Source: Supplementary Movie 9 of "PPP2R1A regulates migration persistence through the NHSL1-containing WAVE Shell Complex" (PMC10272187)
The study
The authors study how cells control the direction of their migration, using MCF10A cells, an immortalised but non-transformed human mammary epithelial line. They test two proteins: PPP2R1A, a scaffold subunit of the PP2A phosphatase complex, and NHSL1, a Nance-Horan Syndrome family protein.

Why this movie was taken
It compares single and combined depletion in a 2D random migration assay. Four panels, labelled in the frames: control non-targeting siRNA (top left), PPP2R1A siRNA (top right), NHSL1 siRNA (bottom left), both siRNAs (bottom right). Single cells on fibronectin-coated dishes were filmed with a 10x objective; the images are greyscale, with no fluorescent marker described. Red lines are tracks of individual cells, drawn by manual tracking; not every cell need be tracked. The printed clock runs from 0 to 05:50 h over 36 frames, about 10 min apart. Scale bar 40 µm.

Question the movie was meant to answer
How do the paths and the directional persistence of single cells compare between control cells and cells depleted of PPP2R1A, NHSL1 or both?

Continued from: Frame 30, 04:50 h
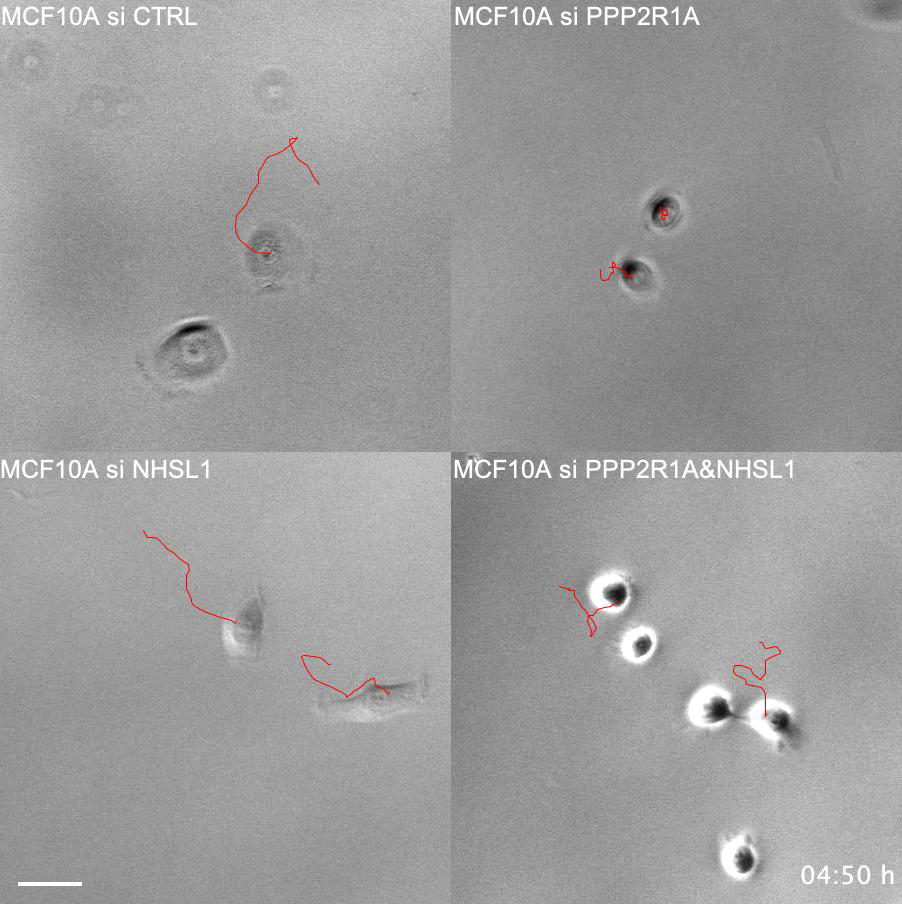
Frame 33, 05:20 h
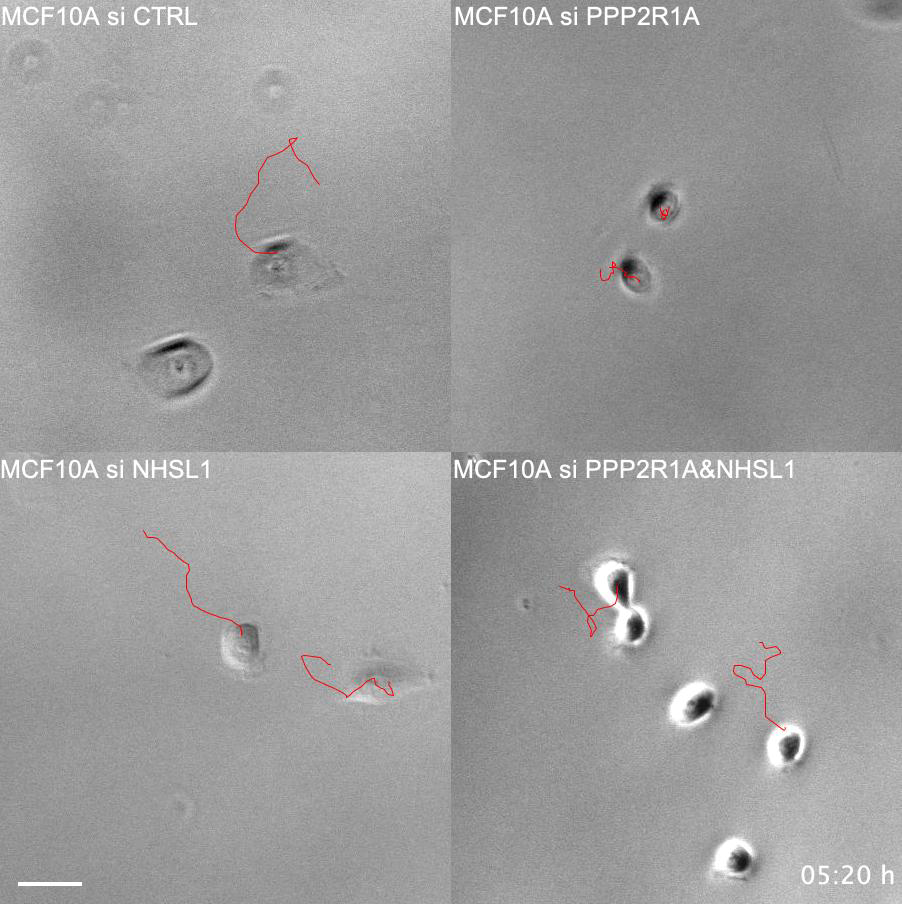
Contact keeps remaking polarity in the doubly depleted cells. The thin junction is gone by 05:00; the tracked cell moves about 16 µm toward its free-side protrusion, then has little visible by 05:20, while its former partner elongates and shifts away. Traction probably broke the link. The former outer cell of the pair, which had rounded up, reaches toward the other tracked cell at 05:00 and touches it by 05:10, so it leaves one contact and makes another within 40 minutes. By 05:20 that tracked cell tapers into the junction and ruffles on its far side, its track turning away, so it no longer reports purely single-cell steering.

The stretched NHSL1-depleted cell retracts one end, mainly between 05:00 and 05:10, shortening to about 55 µm with little nuclear travel. Its companion stretches briefly, retracts its point and bends toward the opposite lamella, so each again resolves opposed ends.

The tracked control cell extends its lamella far ahead, but its nucleus advances only about 8 µm. Its neighbour moves about 13 µm while its front ruffles fade. PPP2R1A-depleted cells barely travel.

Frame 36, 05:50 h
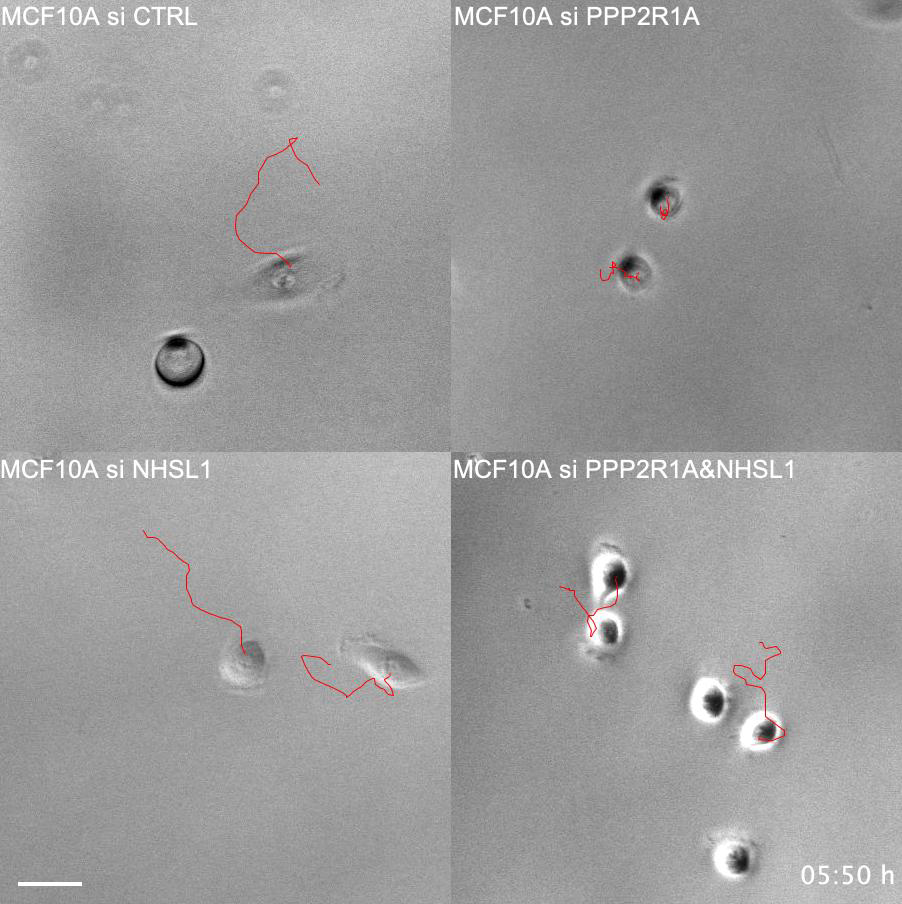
The untracked control cell dismantles its polarity and rounds up, probably to enter mitosis. It goes from about 45 µm long to a smooth sphere about 30 µm across, mostly by 05:40, which could explain its earlier fading ruffles. Detachment could look similar, and no division is seen. The tracked control cell draws out a point behind while its broad front narrows to a ruffling tip that barely advances. Its nucleus shifts about 10 µm, largely sideways to that axis, which fits two ends pulling against each other again.

The doubly depleted tracked cell still in contact keeps ruffling away from its partner, which by 05:50 also ruffles on its free side. The other tracked cell doubles back about 16 µm towards an approaching neighbour. One NHSL1-depleted cell moves its ruffling to the opposite side; its companion travels about 10 µm. One PPP2R1A-depleted cell puts a small ruffle out on one side and creeps about 4 µm toward it; the other barely shifts.

Overall, an NHSL1-depleted cell drew the straightest long path, its companion reversed, the tracked control cell curved widely and doubly depleted cells turned sharply. With so few cells, and contacts steering several, these paths cannot rank persistence; poor travel under PPP2R1A depletion is the clearest difference.

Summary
An MCF10A cell on fibronectin steers by choosing which edge becomes its front, and it moves when adhesion and contraction let the rear follow. Actin assembly at that front probably runs through Rac1, WAVE and Arp2/3, although no molecule is visible here. The tracked control cell stretched and stalled by 01:50, released one end by 02:10, and turned toward the end that held. It met its neighbour near 03:00, moved in tandem with it, and parted by 04:30. The neighbour rounded up by 05:50. NHSL1-depleted cells built lamellae throughout. One moved steadily, while the other reversed by 01:20 and repeatedly exchanged fronts. PPP2R1A-depleted cells stayed mostly round and barely travelled, apart from weak polarisation in one around 03:00–03:50 and a small ruffle in the other near the end. Doubly depleted cells remained compact but moved, with short protrusions that often changed sides, and made contacts from 02:40 that broke or redirected them.

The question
The movie answers only partly. From the tracks at 05:50, the straighter NHSL1-depleted cell ended about 95 µm from its start, with net displacement over 80% of its path. Its companion, the control cell and both doubly depleted cells managed roughly a third to a half. PPP2R1A-depleted cells ended only about 5–25 µm away, on coiled tracks. The control path is a wide curve with one sharp hook (01:20–02:10), whereas doubly depleted paths zigzag (03:10–05:50). In other work NHSL1 limits persistence in B16-F1 cells [PMC8478917] and in MCF10A cells [PMC11696792]; the straight NHSL1-depleted cell fits this, but its companion does not. The movie thus shows poor travel after PPP2R1A depletion, but one or two tracks per condition, several altered by contact, cannot rank persistence or show how the proteins interact.

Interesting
Rear release preceded a control cell's new heading (01:50–02:40). Adhesion lifetime may therefore steer turns alongside front actin. I am fairly confident of the order of events but not of the cause. Paxillin and actin imaging, with local myosin inhibition or laser cutting of one end, would test it.

Fronts held during contact outlasted the junction in the control pair (03:10–04:50), which hints at a short polarity memory. My confidence is moderate to low, because the leader's front partly preceded contact. A Rac1 biosensor, with E-cadherin blocked or cells meeting on micropatterns, would help.

PPP2R1A-depleted cells stayed compact for nearly six hours. In Supplementary Movie 12, PPP2R1A-knockout cells also stayed compact, with tracks within about 20 µm by 05:50, while tracked knockout cells given wild-type protein covered about 70–80 µm. This makes a role for PPP2R1A in travel more likely than a plating accident. The further travel of doubly depleted cells here need not mean that NHSL1 loss relieves a block: in Supplementary Movie 1, one of two compact PPP2R1A-depleted cells coiled over an area about 70 µm wide in seven hours. Cell-to-cell variation could thus explain it. Replicate blinded tracking, knockdown blots, adhesion assays and siRNA-resistant rescues would decide.

